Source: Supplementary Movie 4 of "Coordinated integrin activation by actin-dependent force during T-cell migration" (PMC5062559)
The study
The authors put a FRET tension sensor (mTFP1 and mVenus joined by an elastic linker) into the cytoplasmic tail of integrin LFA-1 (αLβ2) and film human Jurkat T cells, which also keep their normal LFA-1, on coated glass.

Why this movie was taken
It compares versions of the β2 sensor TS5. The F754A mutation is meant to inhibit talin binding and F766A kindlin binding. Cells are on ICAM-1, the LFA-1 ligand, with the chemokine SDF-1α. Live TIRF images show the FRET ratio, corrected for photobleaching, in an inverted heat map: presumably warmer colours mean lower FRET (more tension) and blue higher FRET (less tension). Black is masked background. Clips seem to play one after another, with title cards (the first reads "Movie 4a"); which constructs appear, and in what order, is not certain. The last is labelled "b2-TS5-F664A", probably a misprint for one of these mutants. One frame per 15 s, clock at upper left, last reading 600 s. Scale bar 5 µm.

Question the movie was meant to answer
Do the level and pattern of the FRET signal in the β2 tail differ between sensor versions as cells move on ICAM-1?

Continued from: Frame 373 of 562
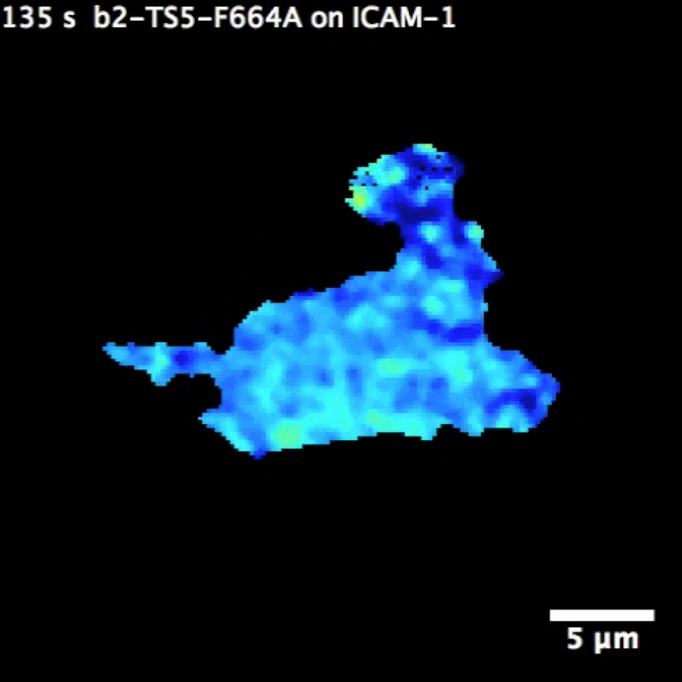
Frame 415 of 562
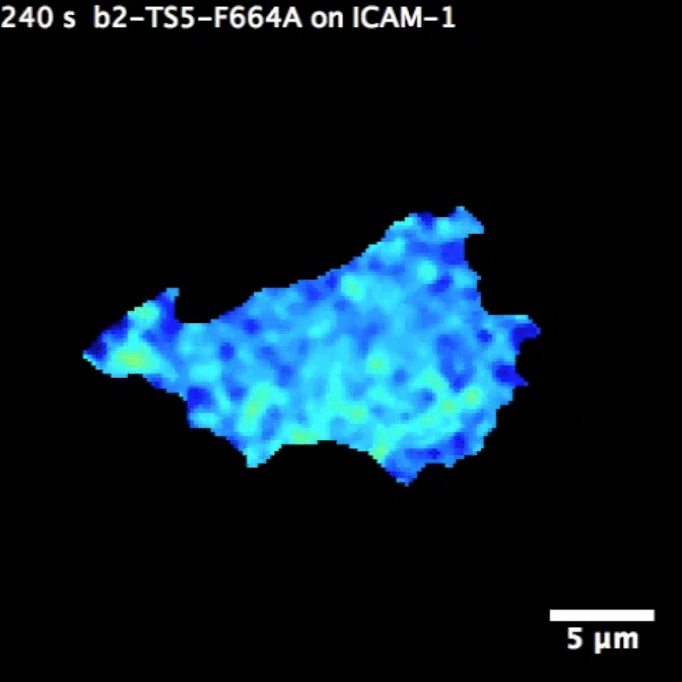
The kindlin-mutant cell abandons its long protrusion and keeps probing, without choosing a front. The hooked arm thickens at 150 s, loses most of its distal head by 165 s and, apart from a brief spike at 210 s, shortens until 240 s, when it is only a blunt corner about 3 µm closer in. Its attachment was probably too weak to resist actin retrograde flow and cortical contraction. The opposite strand does the reverse, filling into a wedge by 150 s and remaking itself as a small foot while its tip stays within about 2 µm. Small spikes and lobes keep changing elsewhere, and the cell barely moves.

The arm's mostly high FRET falls to the body's intermediate level as it merges, so its high ratio went with being an extended protrusion, whether through low load or sparse sensor. More mildly lower-FRET spots appear by 240 s, mainly in the body and new foot, but strong patches remain absent. In evenness this sensor resembles the talin mutant, yet its body steadily displays higher FRET; whether that means less load depends on the two clips sharing a ratio scale, which the movie does not show.

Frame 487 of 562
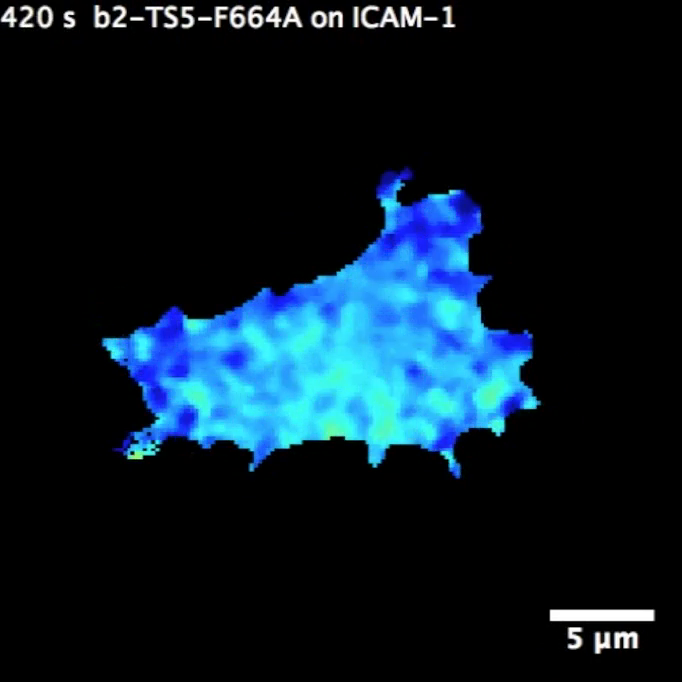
The kindlin-mutant cell keeps protruding from several sites, but none becomes a front, so its body stays where it was. Between 300 and 330 s it sends out a second arm, about 3 µm long with an expanded head, again probably by local actin polymerisation. The arm thins to a stalk by 360 s and loses about 1 µm by 420 s, much as the first one failed. The foot at the opposite end is absorbed as its neck widens by 300 s, and at 420 s a small, dim foot appears beside it. One corner lobe draws in after 300 s, leaving a thin strand that is probably a retraction fibre still held by endogenous LFA-1. The spike that appears along the nearby long margin at 405 s is different: the margin there has not drawn back, so it was pushed out, probably as a filopodium.

Lower-FRET spots fade by 330 s and mildly return along that margin at 420 s. Mostly, the body reads intermediate FRET and the corners and arms higher FRET, a centre-to-edge pattern that fits an unpolarised cell but could also reflect sparse sensor at the edges. Strong low-FRET patches remain absent. The stalling may be ordinary variation between cells rather than an effect of the mutation.

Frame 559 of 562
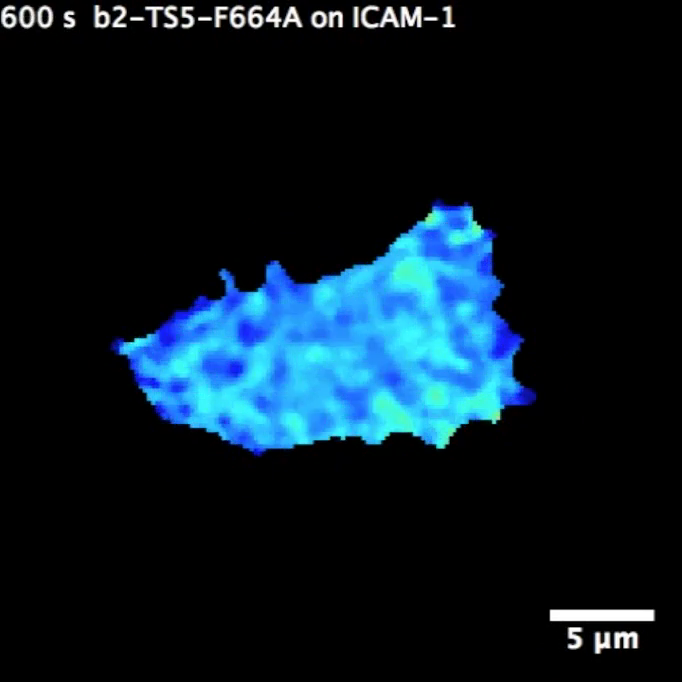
The kindlin-mutant cell makes one last failed attempt to spread, then pulls in its extensions and stays put. The second arm has gone from the footprint by 435 s, apart from a speck at 450 s. At 450 s the corner and small foot at one end are joined by a broad, thin lobe reaching only 1–2 µm farther out, probably an actin-driven lamella. It withdraws by 480 s, and by 540 s that end is a smooth taper. A scrap beside the flank is detached at 450 s, joined to the body as a small lobe at 465 s, detached again at 480 s and gone by 495 s, as membrane would be that touches the glass only in places. The long margin's spikes have nearly all gone by 435 s, as short-lived filopodia would. Small new spikes appear on the opposite flank at 585–600 s.

The lobe's extreme ratios border gaps in its mask and disappear with it, so they probably reflect weak signal. The body stays intermediate with mild mottling, and it neither gains nor loses FRET steadily over the recording. Neither mutant cell shows the reference cell's strong low-FRET patches. That fits adaptor-dependent loading of LFA-1, but those patches never persisted for even one timepoint, so a noisier ratio in the reference cell explains the contrast as well, and there is one cell of each.

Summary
LFA-1 links ICAM-1 on the glass to the T cell's actin. From other work, talin and kindlin bind neighbouring NPxF motifs of the β2 tail (PMC9564206) and bound LFA-1 aligns with retrograde actin flow (PMC5725580); the resulting pull should stretch the TS5 linker and lower FRET. Each clip has its own clock.

The cell with the intact sensor (0–315 s) was already polarised. Its front stalled until 120 s, forked by 180 s and gained about 4 µm between 195 and 225 s, while its tail shortened and its contact grew from about 60 to 100 µm². Its FRET map was strongly mottled, in a pattern redrawn at every timepoint.

The F754A cell (0–225 s) turned, chose one front by 90 s and then glided, shedding its tail strand between 165 and 180 s and doubling its contact to about 180 µm². Its map was smoother, with a lasting front-high gradient.

The third cell, probably F766A (0–600 s), extended arms at about 120–135 and 330 s and a lobe at 450 s. All withdrew and the body stayed put, with mild mottling. Endogenous LFA-1 probably supported adhesion in all three.

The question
The pattern differs clearly. The intact sensor's ratio spread is more than twice that of either mutant cell, with strong low-FRET and very high-FRET patches (frames 31, 103, 157) that F754A (193–283) and the probable F766A (319–559) lack. Another β2-TS5 cell in a companion movie is also strongly mottled. This fits talin- and kindlin-dependent loading, but the patches show no carry-over over 15 s, and an intact β2-TS8 sensor, with a different linker, looks as smooth as the mutants. Noisy ratios in the TS5 cells remain a full alternative.

The level does not separate them. As displayed, F754A typically reads lower FRET than this intact cell and about the same as the companion β2-TS5 cell; the third cell reads higher than F754A but close to this intact cell. There is one cell per construct here, no visible ratio scale, a different palette in the last clip, and one uncertain label.

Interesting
First, both mutant cells read higher FRET in protrusions, and in the F754A cell the gradient travelled with the cell. Intact β2-TS8 cells in the companion movies show a similar edge-high pattern, so it is probably not caused by the mutations. New protrusions may contain fewer loaded integrins, or sparser sensor. A zero-force sensor and co-expressed single-fluorophore β2 tails would separate load from thickness, density and intermolecular FRET.

Second, the intact sensor's patches vanish within 15 s, even while the cell is nearly still. LFA-1 links could load and release within seconds, or this could be noise; the movie cannot decide. Imaging every 1–2 s alongside actin and talin markers, with sensor intensity shown and fixed cells as a noise control, would test it.

Third, the F754A cell migrated persistently while the probable F766A cell never settled on a front. A kindlin-deficient sensor might compete with endogenous LFA-1 and weaken new protrusions, but ordinary variation is as likely. Tracking many cells matched for sensor expression, with and without endogenous β2, would decide.

